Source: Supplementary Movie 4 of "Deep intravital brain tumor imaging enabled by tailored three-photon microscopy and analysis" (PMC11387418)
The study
The authors combine three-photon microscopy, adaptive optics and AI-based denoising and segmentation (Deep3P) to film human patient-derived glioblastoma cells, implanted in the cortex of adult nude mice, deep in the living, anaesthetised brain, and study how they behave in grey and white matter.

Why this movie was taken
It is part of the description of how single tumor cells move within the corpus callosum, a white matter tract. Tumor cells carry membrane-bound GFP (green), which outlines the cell body (soma) and its thin protrusions, called tumor microtubes when at least 10 µm long. No drug is given. The views are 3D time-lapse renderings in a gridded box, with a clock in minutes; time-lapse volumes in the study were taken every 20 min. Imaging depth 990-1020 µm. The file opens with a title card and contains several example cells, probably one after another, so the clock may restart. The cell line (S24 or T269) and the scale are not stated.

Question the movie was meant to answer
Do the cell bodies and protrusions of glioblastoma cells in the corpus callosum change position or shape over a few hours, and does this differ between cells?

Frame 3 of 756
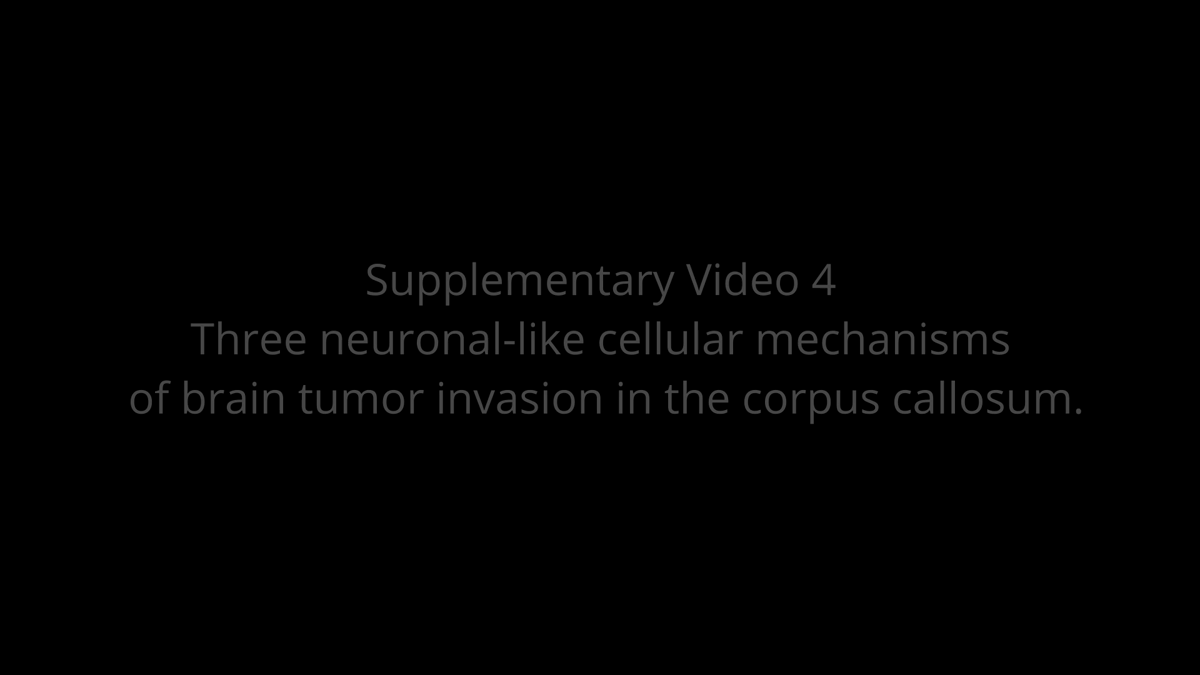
Glioblastoma cells invade the brain as individuals, and here patient-derived human cells have spread into the mouse corpus callosum, a tract of densely packed, largely parallel myelinated axons about 1 mm below the cortical surface. Each cell has a soma holding the nucleus, and thin membrane protrusions, called tumor microtubes when at least 10 µm long. Membrane-bound GFP outlines both, so it reports cell shape and position, but not the cytoskeleton, calcium or the axons around the cell.

In other work, invading glioblastoma cells move much as immature neurons do: actin and microtubules extend and steer a leading process, while actomyosin contraction and microtubule motors help pull the nucleus through narrow spaces. Three modes have been described: branching migration, locomotion and translocation, which differ in how process dynamics are coupled to soma movement. The aligned fibres probably guide these cells and also confine them, though axons are not labelled here.

The experiment asks whether somata and microtubes move or remodel over a few hours, and whether cells differ, with no drug given. No cell is visible yet: the title card announces "three neuronal-like cellular mechanisms" of invasion, which is the authors' interpretation, still to be tested against the cells themselves.

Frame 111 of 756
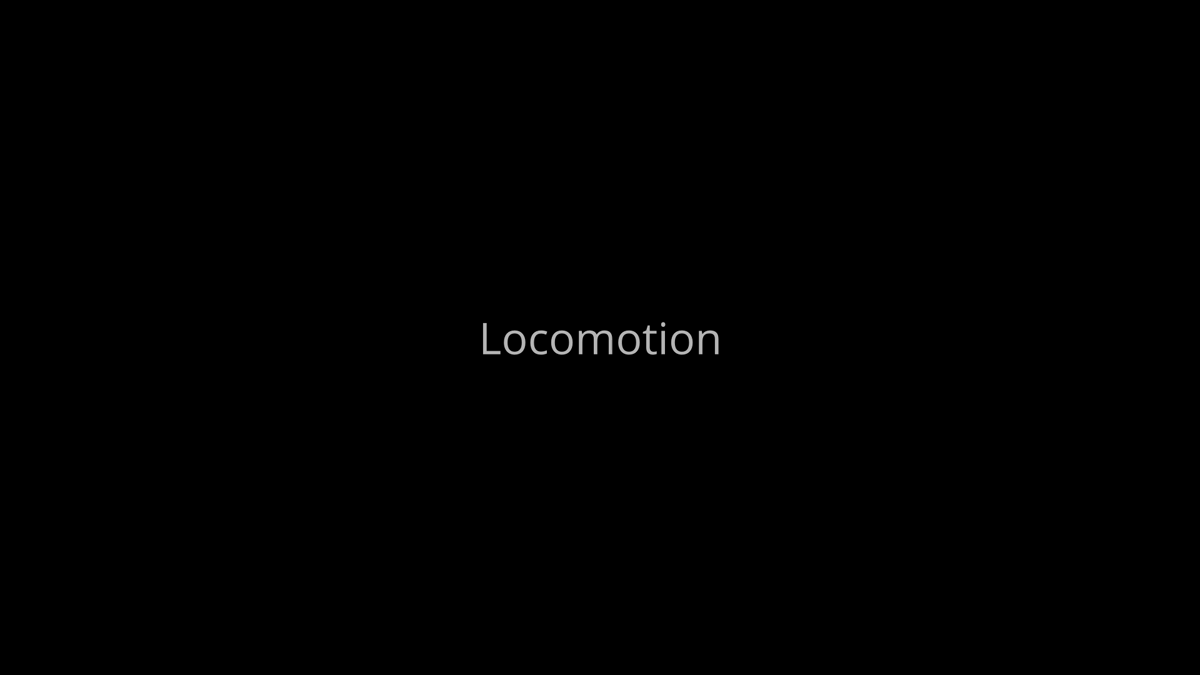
No cell is on view yet, so nothing can be said about movement. The card only tells us that the authors class the next example as locomotion.

In migrating neurons and in earlier work on glioblastoma, locomotion means that the soma and its leading process advance together. The tip extends about as fast as the nucleus is drawn forward, so the process keeps roughly the same length. In translocation, by contrast, the soma moves into a process whose tip stays put, and the process shortens. Locomotion therefore probably needs new adhesion and cytoskeletal growth at the tip to keep pace with pulling on the nucleus and release at the rear.

The membrane GFP can test this through geometry: soma and microtube tip should shift in the same direction by similar distances. With volumes 20 min apart, short bursts and pauses of the nucleus could be averaged into apparently smooth movement.

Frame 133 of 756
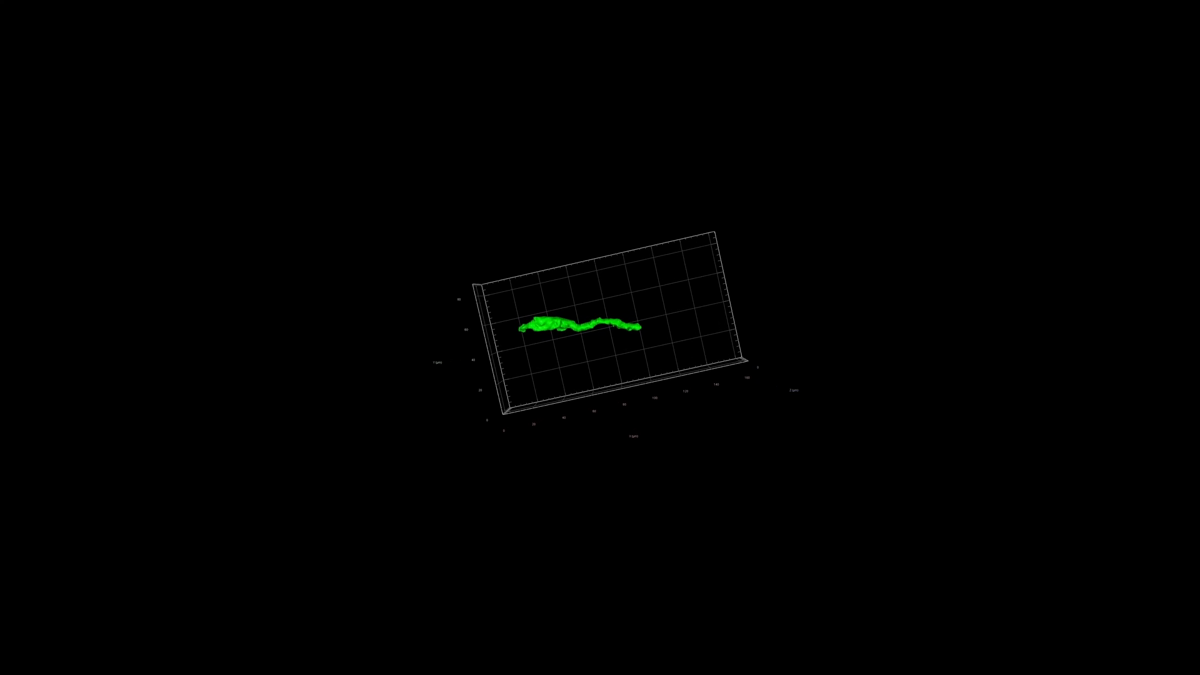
The glioblastoma cell is strongly polarised before any movement is shown: membrane GFP outlines an elongated soma with one long, unbranched process at one end and only a short stub at the other. If the faint axis marks are in 20 µm steps, the cell spans roughly 80 µm and its process about 45 µm, well above the tumor microtube threshold. The soma tapers into the process, a shape that fits a nucleus squeezed along a narrow path, though the nucleus is unlabelled.

This resembles a migrating immature neuron, so the long process is probably the leading one, but only displacement can show that. Its gentle bends may reflect weaving between axon bundles.

The cell and its box grow together as the view zooms in, with shape and position against the grid unchanged. This is therefore a starting posture, not growth or locomotion.

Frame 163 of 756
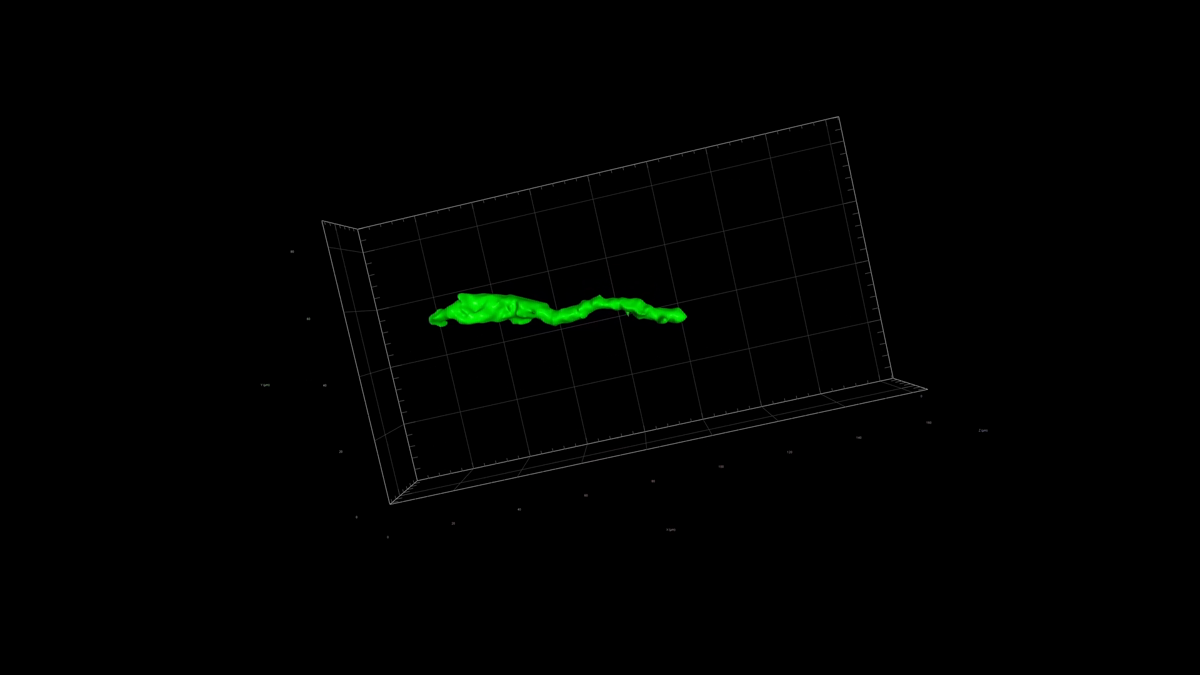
The glioblastoma cell has not moved or remodelled: soma, rear stub and long process keep the same proportions and bends while the cell and its box enlarge together. No clock is running, so this is still one time point, and it says nothing yet about whether the cell is motile or resting.

The closer view does show that the process stays fairly even in calibre to a blunt tip, with no obvious splayed growth cone and no side branch beyond tiny spurs. An unbranched process suits a cell following one path along the tract, rather than sampling several directions as in branching migration, although branches can come and go over hours. The spurs and the uneven soma surface could be short filopodia-like protrusions or membrane pressed against neighbouring fibres, but roughness from segmenting and surface rendering would look the same. Only spurs that persist or grow between volumes would count as biology.

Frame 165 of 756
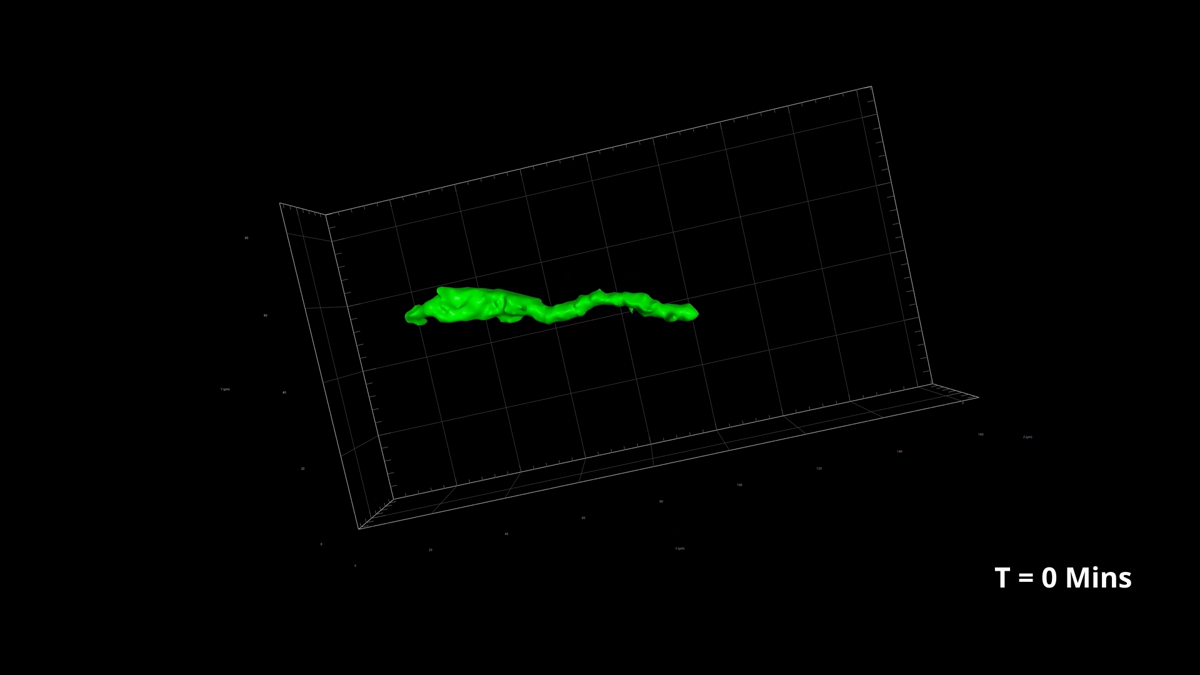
The glioblastoma cell is unchanged: the rear stub, soma, bends and small spurs all keep their proportions while the view enlarges, and the clock now appears at 0 min. This polarised shape is therefore the baseline for the time-lapse, and no migration has been recorded yet.

The cell offers three landmarks for telling the modes apart: the rear stub, the point where the soma narrows into the process, and the process tip. If all three advance together, adhesion and growth at the front are probably keeping pace with nuclear pulling and rear release, as the locomotion label claims. If only the soma advances toward a fixed tip, that would be translocation. The bends add a further test: bends that stay in place while the soma passes through them would suggest a path set by the surrounding tissue, whereas bends that travel with the cell would suggest its own shape.

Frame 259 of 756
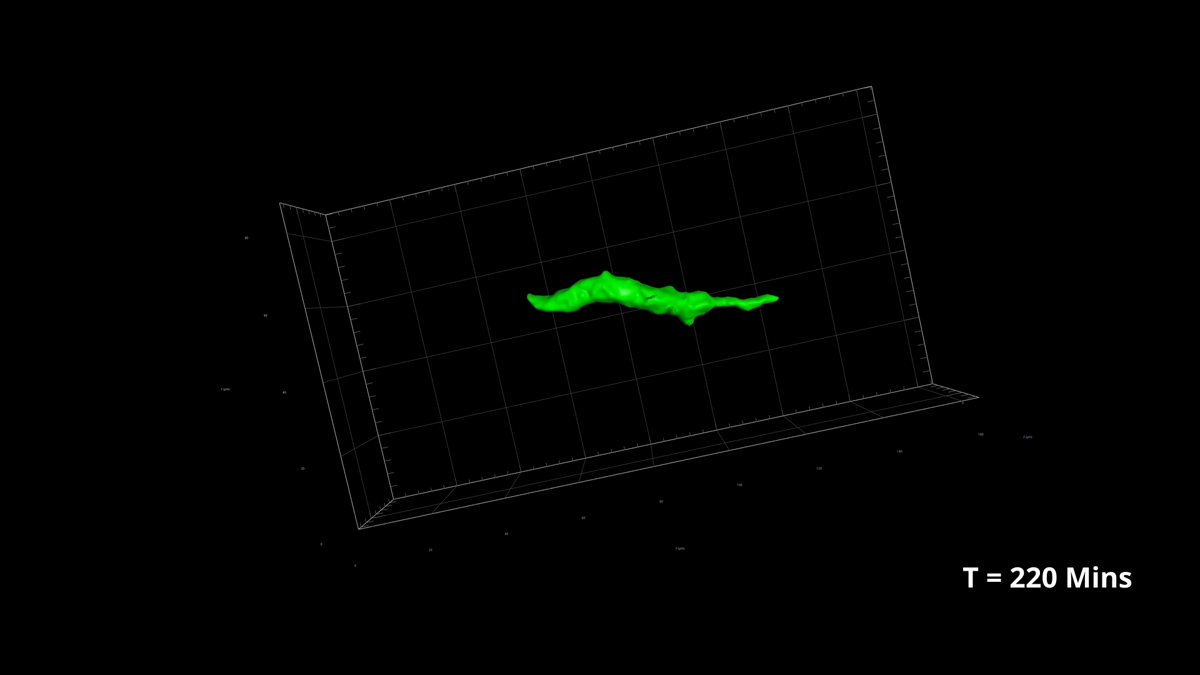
The glioblastoma cell is migrating: over 220 min the whole cell advances along its own long axis, process first, confirming that this is the leading end. On the 20 µm grid, the rear gains about 35 µm (roughly 10 µm/h), the bulk of the soma about 45 µm and the tip only about 23 µm, though the soma is now too drawn out to place the nucleus exactly.

Progress is uneven. By 40 min soma and tip edge forward about 5 µm while the rear stub stays behind, then the rear jumps about 17 µm by 60 min, probably as trailing adhesions release and actomyosin contracts. The soma pushes through the bends by 160 min, after which the cell body hardly advances. The tip is less steady: it thins from about 80-100 min, reaches some 30 µm ahead of its start by 200 min, then lies about 10 µm further back at 220 min, so it probably probes and partly withdraws, unless its thinnest end dropped below segmentation.

The bends stay in place as the soma passes through them, supporting a path set by surrounding tissue, probably fibres. Tip growth fits locomotion, but the shortened process adds a translocation-like component.

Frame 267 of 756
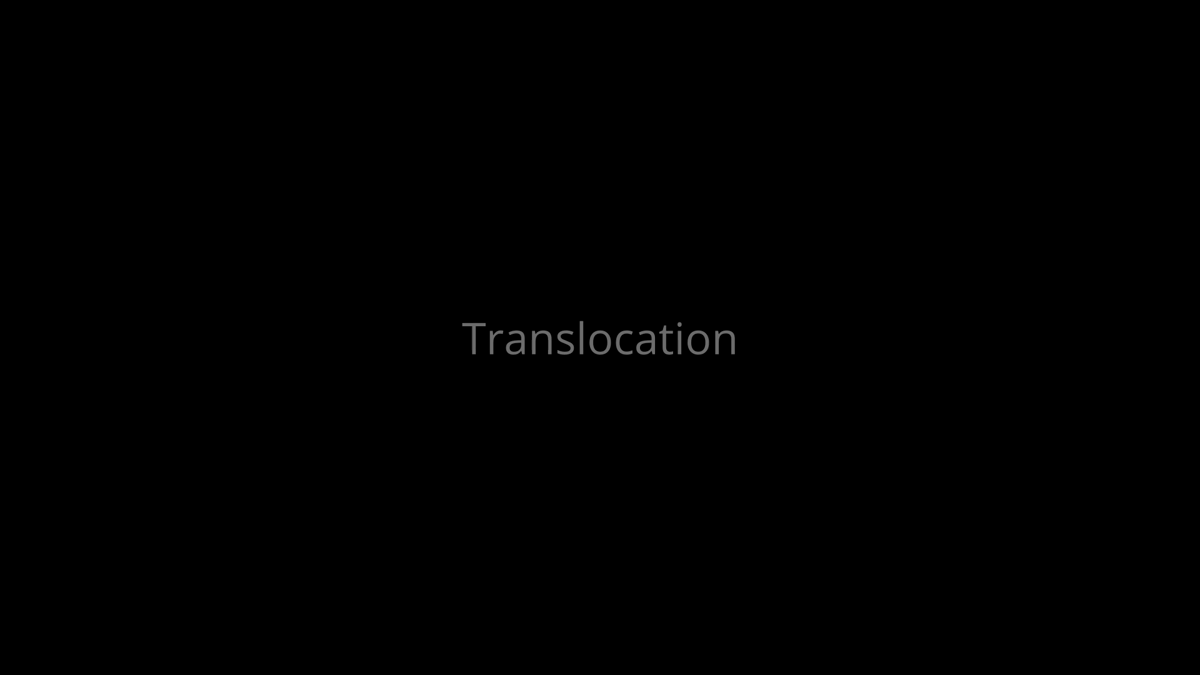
No cell is on view, so nothing new has happened in the tissue: the first glioblastoma cell's record ends at 220 min, and the card says only that the authors class the next example as translocation. The first cell was last seen with its soma drawn out behind a short, thin leading process, so whether it would have regrown that process and advanced again remains unknown.

In somal translocation of developing neurons, the leading process stays anchored at its far end while the nucleus and cytoplasm are drawn into it, so the process shortens as the soma advances. If glioblastoma cells do the same, a tumor microtube laid down earlier could serve as a ready-made track, with motors and actomyosin supplying the force and little new tip growth needed. The next cell should then show a nearly fixed tip. Substantial tip extension would instead suggest that the two modes grade into each other, as the first cell's mixed behaviour already hints.

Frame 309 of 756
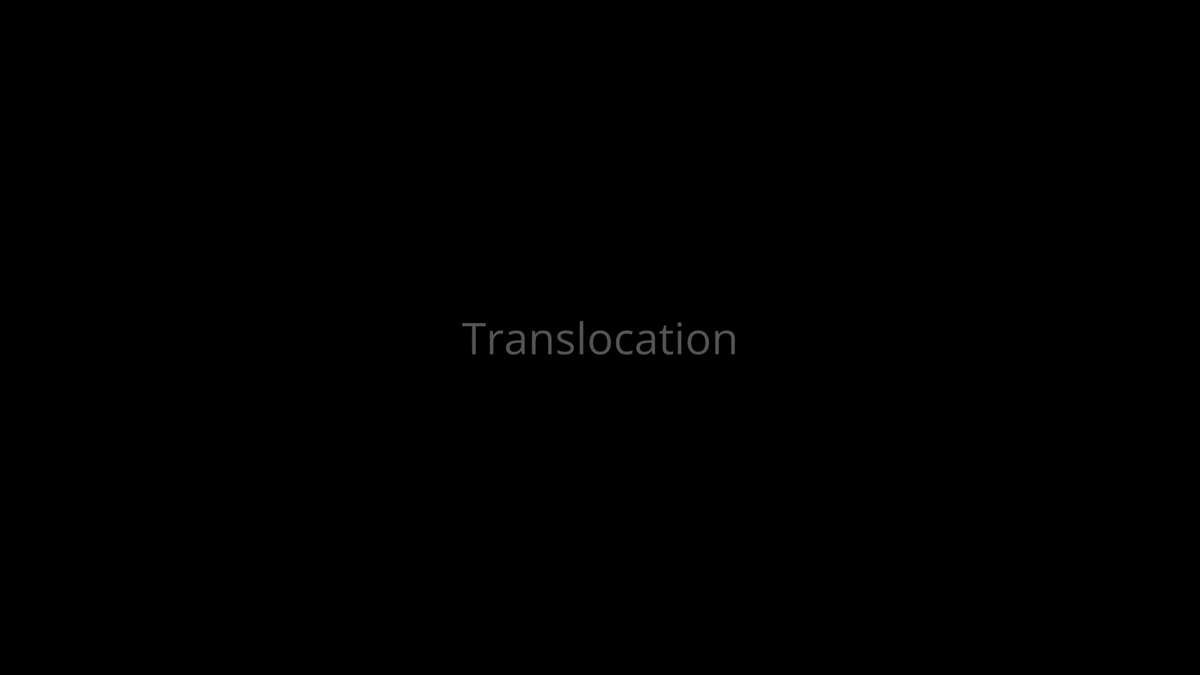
No glioblastoma cell is on view yet, and no biological time has passed: the card still announces only the authors' class, translocation, so the expectation of a soma moving toward a nearly fixed tip remains untested.

One caution matters before the cell appears. A process that shortens ahead of an advancing soma does not by itself prove translocation, because a tip pulling back toward the soma would shorten it too. Only the tip's position against the grid separates the two: an anchored tip would suggest that adhesions there resist the pull on the nucleus, whereas a retreating tip would suggest that they are giving way. What happens behind the soma is also informative. A rear that follows closely would mean the whole cell body has relocated, while a lengthening trailing process would mean that mainly the nucleus and surrounding cytoplasm have shifted within a cell that stays stretched along the tract.

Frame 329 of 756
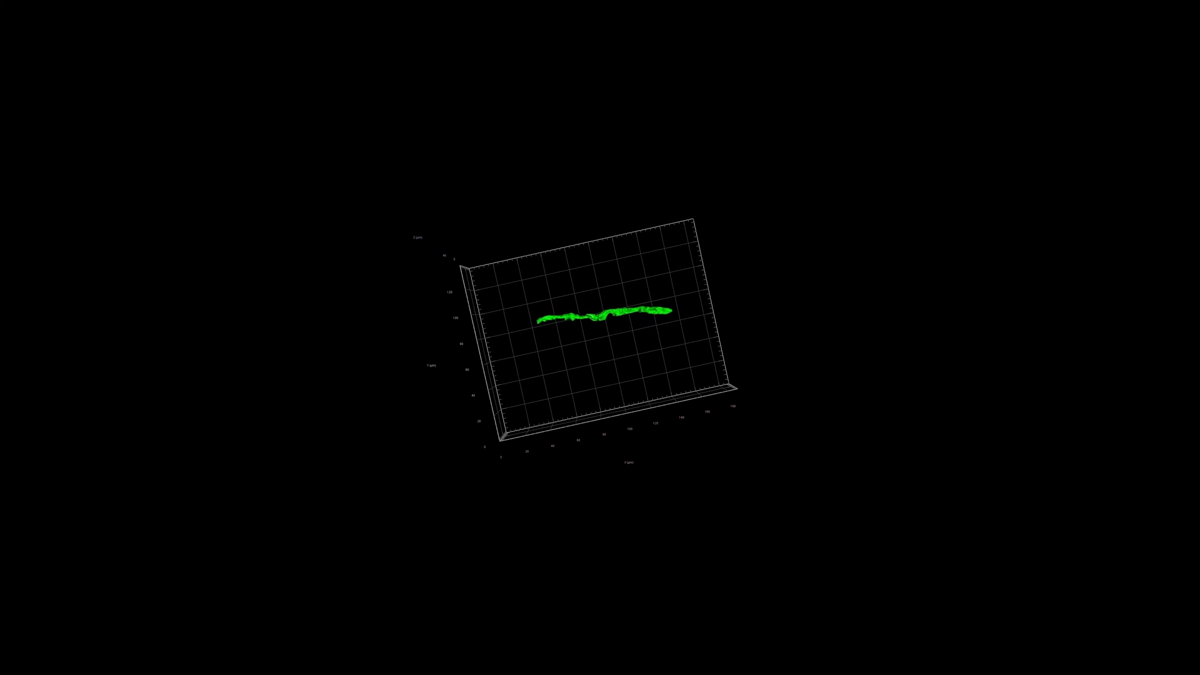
The second glioblastoma cell is stretched almost straight along one axis, with no rounded soma. Membrane GFP outlines a thicker half that ends bluntly and a thinner, slightly knobbly half that narrows to a small hooked tip, with a sharp step where they meet. With axis ticks that appear to be in 20 µm steps, the cell spans about 110 µm, longer than the first. The thinner half, at roughly 55 µm, well exceeds the tumor microtube threshold. The nucleus probably lies in the thicker half, drawn out by confinement between fibres, but neither nucleus nor axons are labelled.

No clock is running, and cell and box enlarge together, so this is a starting posture and not yet translocation. If the thinner half is the leading process, thick cell body should pass the step toward a nearly fixed hooked tip. The step may mark a shift between neighbouring fibre paths, and a narrow passage there could make the nucleus pause.

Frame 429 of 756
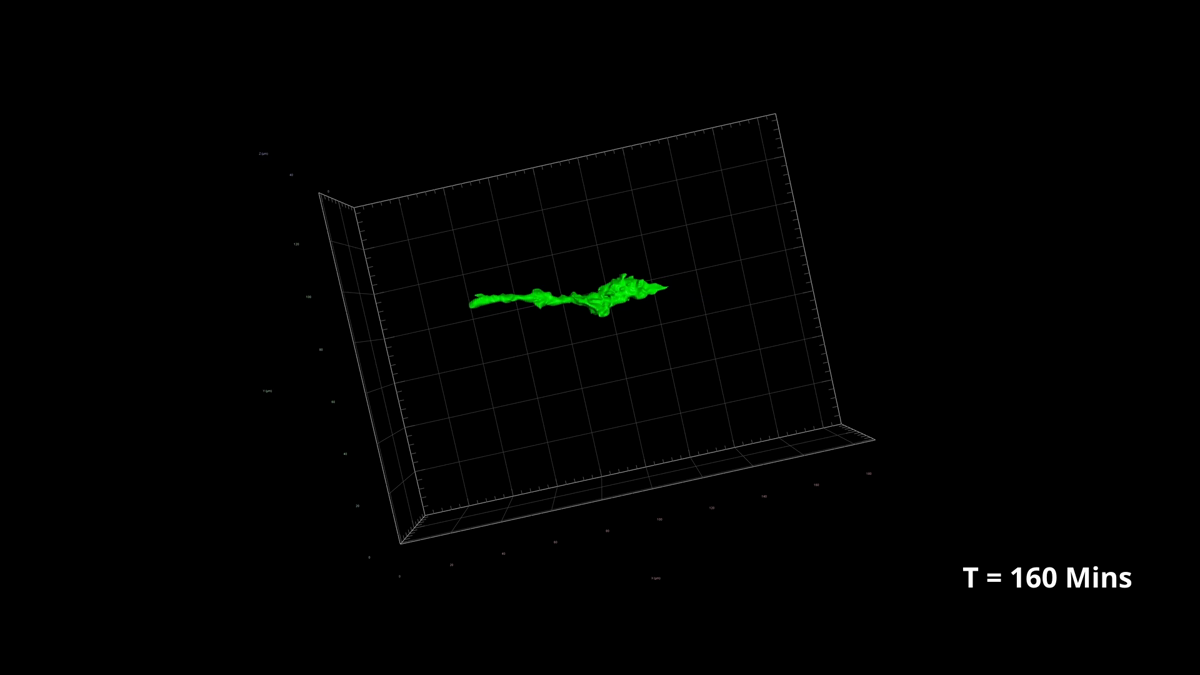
The second glioblastoma cell is pulling its body toward the anchored tip of its leading process, as translocation predicts. Over 160 min the tip stays at the same grid position, within frame-to-frame variation, and a small swelling midway along the process also holds still. The rear moves up about 30 µm on the 20 µm grid.

The rear end hardly advances by 40 min, although the thick half already narrows to a waist at 20 min, with a second thick part behind it. At 80 min that rear part appears cut off, but by 100 min it is a thin continuous tail, so a strand too thin to segment is likelier than true detachment. Its contents seem to drain forward into the mass at the step, which grows as the tail shrinks. The largest rear advance comes between 120 and 160 min, and a short spur, about 5 µm, shows at the neck at 140 min only.

The soma gathers into a broad mass at the step and barely enters the process, which remains about 50 µm long. So far the rear has mainly been gathered in, probably by actomyosin contraction and adhesion release. The pile-up fits a narrow passage delaying the nucleus, though the nucleus is unlabelled, and contraction alone could also round the soma.

